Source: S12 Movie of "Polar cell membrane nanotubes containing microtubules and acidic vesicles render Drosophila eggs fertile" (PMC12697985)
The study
The authors use fly genetics, live imaging and immunostaining to study the polar cells, two specialised follicle cells at the centre of the border cell cluster. Late in oogenesis these cells extend a thin protrusion at the developing micropyle, the eggshell structure through which sperm enter.

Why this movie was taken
It is part of the live description of lysosomes in otherwise normal polar cells. An early stage 13 egg chamber in culture, genotype upd-Gal4; UAS LAMP1-GFP; UAS mCD8-mRFP, so both markers are driven in the polar cells. LAMP1-GFP (green) marks lysosomes; mCD8-mRFP (red) marks cell membrane, including the protrusion; overlap looks yellow. Grey is the transmitted-light (DIC) image. Single merged panel, confocal, 100x. The methods give one image every 1.5 min and the caption about 1 h in total; the file has 29 frames, so the exact span is unsure. No clock is printed. Scale bar 20 µm.

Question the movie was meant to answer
Where is the lysosomal marker in the polar cells and their protrusion, and does its position change over time?

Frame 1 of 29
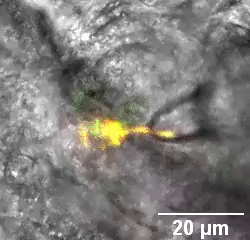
The polar cells are a pair of follicle cells carried at the centre of the border cell cluster to the front of the oocyte. There, border cells and neighbouring follicle cells build the micropyle, and the polar cells send a thin process into it. In other work, this process is thought to help keep the sperm channel open while eggshell is laid down around it. Here upd-Gal4 drives both markers in the polar cells: mCD8-mRFP outlines their membrane and LAMP1-GFP reports late endosomes and lysosomes, which degrade cargo and can also move along microtubules or fuse with the plasma membrane. The question is whether this compartment stays in the cell body or enters the protrusion.

At the start, the protrusion is already out, reaching about 12 µm from a cell body region roughly 11 µm across. LAMP1 is most concentrated in the body, especially at the base of the protrusion, where both markers saturate and single lysosomes cannot be resolved. A patch richer in LAMP1 than membrane marker lies farther back. LAMP1 is also in the protrusion, with a swollen, strong patch near its visible end, so lysosomes have probably already entered. The dark lines converging along the protrusion are probably boundaries of the forming micropyle. One frame cannot show direction of transport.

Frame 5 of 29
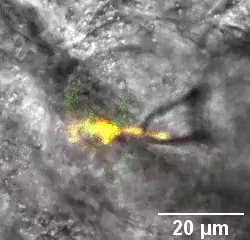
The polar cells keep their lysosomal compartment in both the cell body and the protrusion over about 6 min (if frames are 1.5 min apart), with no clear net transport between them. The protrusion stays about 11-12 µm long, and the LAMP1-rich swelling holds its place just behind the visible tip. The whole cell pair slides back by about 1.5 µm, but the forming micropyle moves with it, so this is tissue or sample movement rather than retraction. A stable swelling suggests lysosomes parked or confined in the narrow process, although balanced traffic in both directions would look the same at this sampling.

In the cell body, the saturated LAMP1 region becomes slightly longer and flatter, and the strongly LAMP1-rich patch behind it blends further into it. The organelles may be rearranging there, but a small change in cell shape or focal plane could explain this too, as the surrounding tissue also changes texture.

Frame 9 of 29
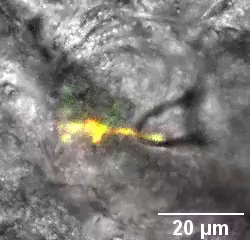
The polar cell bodies now draw back from the forming micropyle while the end of their protrusion stays in place. The body moves back about 2-2.5 µm, but the micropyle boundaries and the protrusion tip shift only about 1-1.5 µm, so shared drift no longer explains everything. The protrusion lengthens by about 1 µm, to roughly 13 µm, and the tip does not advance into the channel. The middle LAMP1 patch moves back with the body while its gap to the distal swelling widens, so the process is stretching between the two patches rather than being paid out at its base. The tip is probably held by the surrounding micropyle while the body is pulled or reshaped, though tilt could look similar.

LAMP1 begins to build up in the distal swelling: it rises there while mCD8 does not, and in the middle patch the balance of the two markers hardly changes. That difference makes refocusing an unlikely cause, so lysosomes or LAMP1-bearing membrane have probably gathered near the tip, although nothing is seen travelling there. In the body, the mass at the base shrinks slightly. The rear looks paler but gains neither marker, so there is no sign of lysosomes moving rearward.

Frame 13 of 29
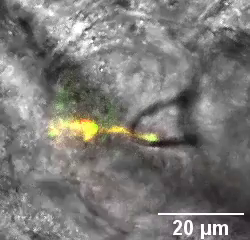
The polar cells now move back more nearly together with the forming micropyle, so the body's pull away from the tip has eased. The micropyle boundaries and protrusion tip shift about 1.5 µm rearward and the body about 2-2.5 µm, leaving the protrusion roughly 14 µm long. The tip again makes no advance relative to the channel, which fits a process held within the micropyle.

The distal swelling keeps gaining LAMP1 while its mCD8 stays level, whereas the middle patch holds about the same amount of LAMP1. The gain is therefore local to the end of the process and is not paid for by the middle patch. Lysosomes have probably been retained there after arriving in carriers too small or fast to see, though no cluster crosses the thinner, mCD8-rich stretch between the patches.

In the body, LAMP1 and membrane marker separate more clearly. A LAMP1-rich spot at the rear and a LAMP1-rich edge facing the protrusion persist over several minutes, while mCD8 dominates along one side. Lysosomes have probably regrouped locally, although shifting focus could reveal existing clusters. LAMP1 at both ends argues against simple misalignment of the two channels.

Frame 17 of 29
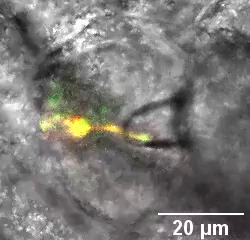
The polar cells and the forming micropyle now move as one unit, so the earlier drawing back of the cell body has stopped. Body, protrusion tip and micropyle boundaries all shift rearward by about 1.5-2 µm, and the protrusion stays near 14 µm with its tip fixed relative to the channel. Lysosomes hold their places within it: LAMP1 still marks the distal swelling and the middle patch, about the same distance apart, which favours anchoring or confinement over net transport. The stretch leaving the body stays thin and richer in mCD8, so no large lysosome cluster is seen crossing it.

In the body, the compartment divides more clearly. The front mass becomes compact and rounded, while the rear LAMP1 forms an arc around a dimmer centre, then weakens. The arc may be lysosomes pushed around a nucleus or large vacuole, though neither is labelled. The rear LAMP1-rich spot seen earlier spreads and fades rather than persisting, through local rearrangement or a focus change.

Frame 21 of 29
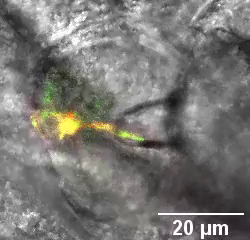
The polar cells keep lysosomes in the protrusion, but within its distal part LAMP1 slides back from the tip. The brightest LAMP1, which sat about 1.5 µm behind the tip, moves step by step to about 4.5 µm behind it over the last two or three frames, leaving a weaker peak near the tip and a streak some 5-6 µm long. The average step is roughly 1 µm per frame, slow for motor-driven transport in other cells but compatible with brief runs and pauses. Total distal LAMP1 hardly changes, so this is redistribution rather than loss. A slight swelling of mCD8 appears at the same place by the end, so LAMP1 membrane may be packed in a small bulge. The middle patch dims in both markers and keeps nearly the same balance. This weakens the earlier idea of firm anchoring, but shows no delivery from the body.

The rounded apex of the micropyle pocket fades as its walls straighten and begin to part around the process, through growth or a change of plane, so tilt could contribute to the slide. The tip holds its place in the pocket as both shift rearward by nearly 2 µm, while the body shifts somewhat more and the protrusion reaches nearly 15 µm.

In the body, the rear arc becomes a clearer ring: LAMP1-rich spots line the back and one side of a dim centre, and mCD8 lies along the other. This supports lysosomes crowded around a nucleus or vacuole, still unlabelled. The front mass grows angular, probably through cell reshaping.

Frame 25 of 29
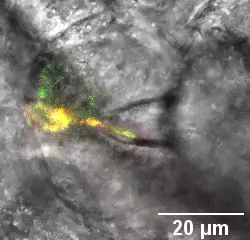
The polar cells keep LAMP1 along the whole protrusion, but its distal part now loses some of it. The bright spot that had slid back from the tip is gone one frame later, when LAMP1 again peaks within about 2 µm of the tip, so that slide did not carry on toward the body. The distal streak then stays weaker, down by about a fifth, while its mCD8 is unchanged. Lysosomes have probably dispersed, moved on unseen or left the plane; bleaching is less likely because the drop is sudden.

The diffuse, mCD8-rich middle stretch condenses into a compact patch rich in both markers, half as long and at most about 0.5-1 µm closer to the body. The patch forms over a frame or two rather than gradually. Because both markers rise there, it is probably a local swelling crowded with organelles, although refocusing could contribute. No LAMP1 is seen travelling between distal streak and patch, so rearward transport remains a guess.

The protrusion stays near 15 µm, with no advance of its tip, and the micropyle walls now run past it without a closed apex in this plane. In the body, the front mass opens into a hook around a dimmer centre and the rear ring fades, probably through lysosome rearrangement or cell rotation.

A LAMP1-channel spot beside the pair sharpens without mCD8; it may be autofluorescence or a neighbouring cell, so it cannot be counted as polar-cell lysosomes.

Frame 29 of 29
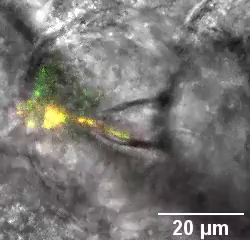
The polar cells end the movie with lysosomes in both the body and the protrusion, and no visible net transfer between them. The compact LAMP1- and mCD8-rich patch near the body loosens into an uneven streak with small peaks, so the clustering noted at frame 25 was short-lived and gives little support for rearward transport. The distal streak stays LAMP1-rich close behind the tip. Lysosomes probably shuffle locally within a narrow process, but separate organelles cannot be followed.

The tip and micropyle shift rearward together by about 1.5 µm, and the protrusion stays near 15 µm. Its overall gain of about 3 µm came mostly as the body drew back from a tip held in the channel.

In the body, the hook closes into a compact mass, leaving a small cluster at the rear; lysosome regrouping, cell rotation or refocusing could explain this. The LAMP1-channel signal beside the pair broadens into haze without clear mCD8, so autofluorescence or neighbouring cells remain possible sources.

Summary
The polar cells extend a thin process into the forming micropyle, where other work suggests it helps keep the sperm channel open. LAMP1-GFP reports late endosomes and lysosomes, and mCD8-mRFP reports membrane. Times assume 1.5 min per frame (42 min in all); a 1 h movie would make them about 1.4 times longer.

At 0 min the protrusion is already out, about 11-12 µm long, with LAMP1 in the body, a middle patch and a distal swelling. It stretches to about 13 µm by 12 min and 14 µm by 18 min, mainly between the two patches as the body draws back, then reaches nearly 15 µm by 30 min and stays there. The tip stays about 6 µm inside the narrow end of the micropyle, and the micropyle lengthens with it. The distal swelling gains LAMP1 relative to mCD8 from about 6 to 30 min. Between 24 and 30 min its brightest part slides about 3 µm back from the tip, then distal LAMP1 drops abruptly. Near 36 min a patch condenses closer to the body, then loosens by 42 min. In the body, LAMP1 forms a ring around a dim centre near 30 min, then regroups. Lysosomes probably gather distally and then redistribute locally while the tissue stretches.

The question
The lysosomal marker is in both the cell body and the protrusion in every frame. Most signal is in the body, especially at the protrusion base. Its position does change. The distal LAMP1-to-mCD8 ratio rises by about half between frames 5 and 19-21, while the ratio in the middle patch stays level, so LAMP1 probably accumulates toward the tip. The ratio falls back at frame 22 to about a fifth above its frame 5 value and stays near there. The bright distal LAMP1 moves back from the tip over frames 19-21, but is again near the tip at frame 22. The proximal patch condenses at frames 24-25 and loosens by frame 29. The movie answers location clearly and change over time partly. One plane and 1.5 min sampling prevent tracking of single lysosomes, so neither delivery from the body, return to it, nor fusion with the plasma membrane is shown.

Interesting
1. LAMP1 builds up in the distal protrusion over about 20 min and then partly disappears within one frame, while mCD8 there declines only slowly. Lysosomes may be retained near the tip and then released, dispersed or moved, perhaps to secrete enzymes or remodel membrane. The rise is fairly certain; the cause of the drop, which could include a change of plane, and the function are guesses. Test with fast 3D imaging, photobleaching of the distal swelling, and acidity or exocytosis reporters.

2. The body moves rearward about 14 µm, the protrusion tip and the narrow end of the micropyle about 11 µm, and the micropyle's upper far corner about 8 µm. The micropyle therefore lengthens by about 2-3 µm, and its rounded apex opens into separate walls from about frame 19. The axis may stretch, with the body pulled by neighbouring cells or eggshell growth. Confidence is moderate because tilt could contribute, especially to the opening. Test with 3D imaging, independent eggshell and neighbour-cell markers, and laser cutting of the protrusion.

3. LAMP1-channel signal beside the pair, with little mCD8, is faint at frame 1 and clearly stronger by frames 17-29. A comparable halo is much weaker in the late stage 13 chamber of companion movie S14, although display settings may differ. It could be autofluorescence, driver activity in neighbouring border cells, or released material. Confidence in its source is low. Test with driver-free controls, spectral imaging and a neighbour-cell membrane marker.

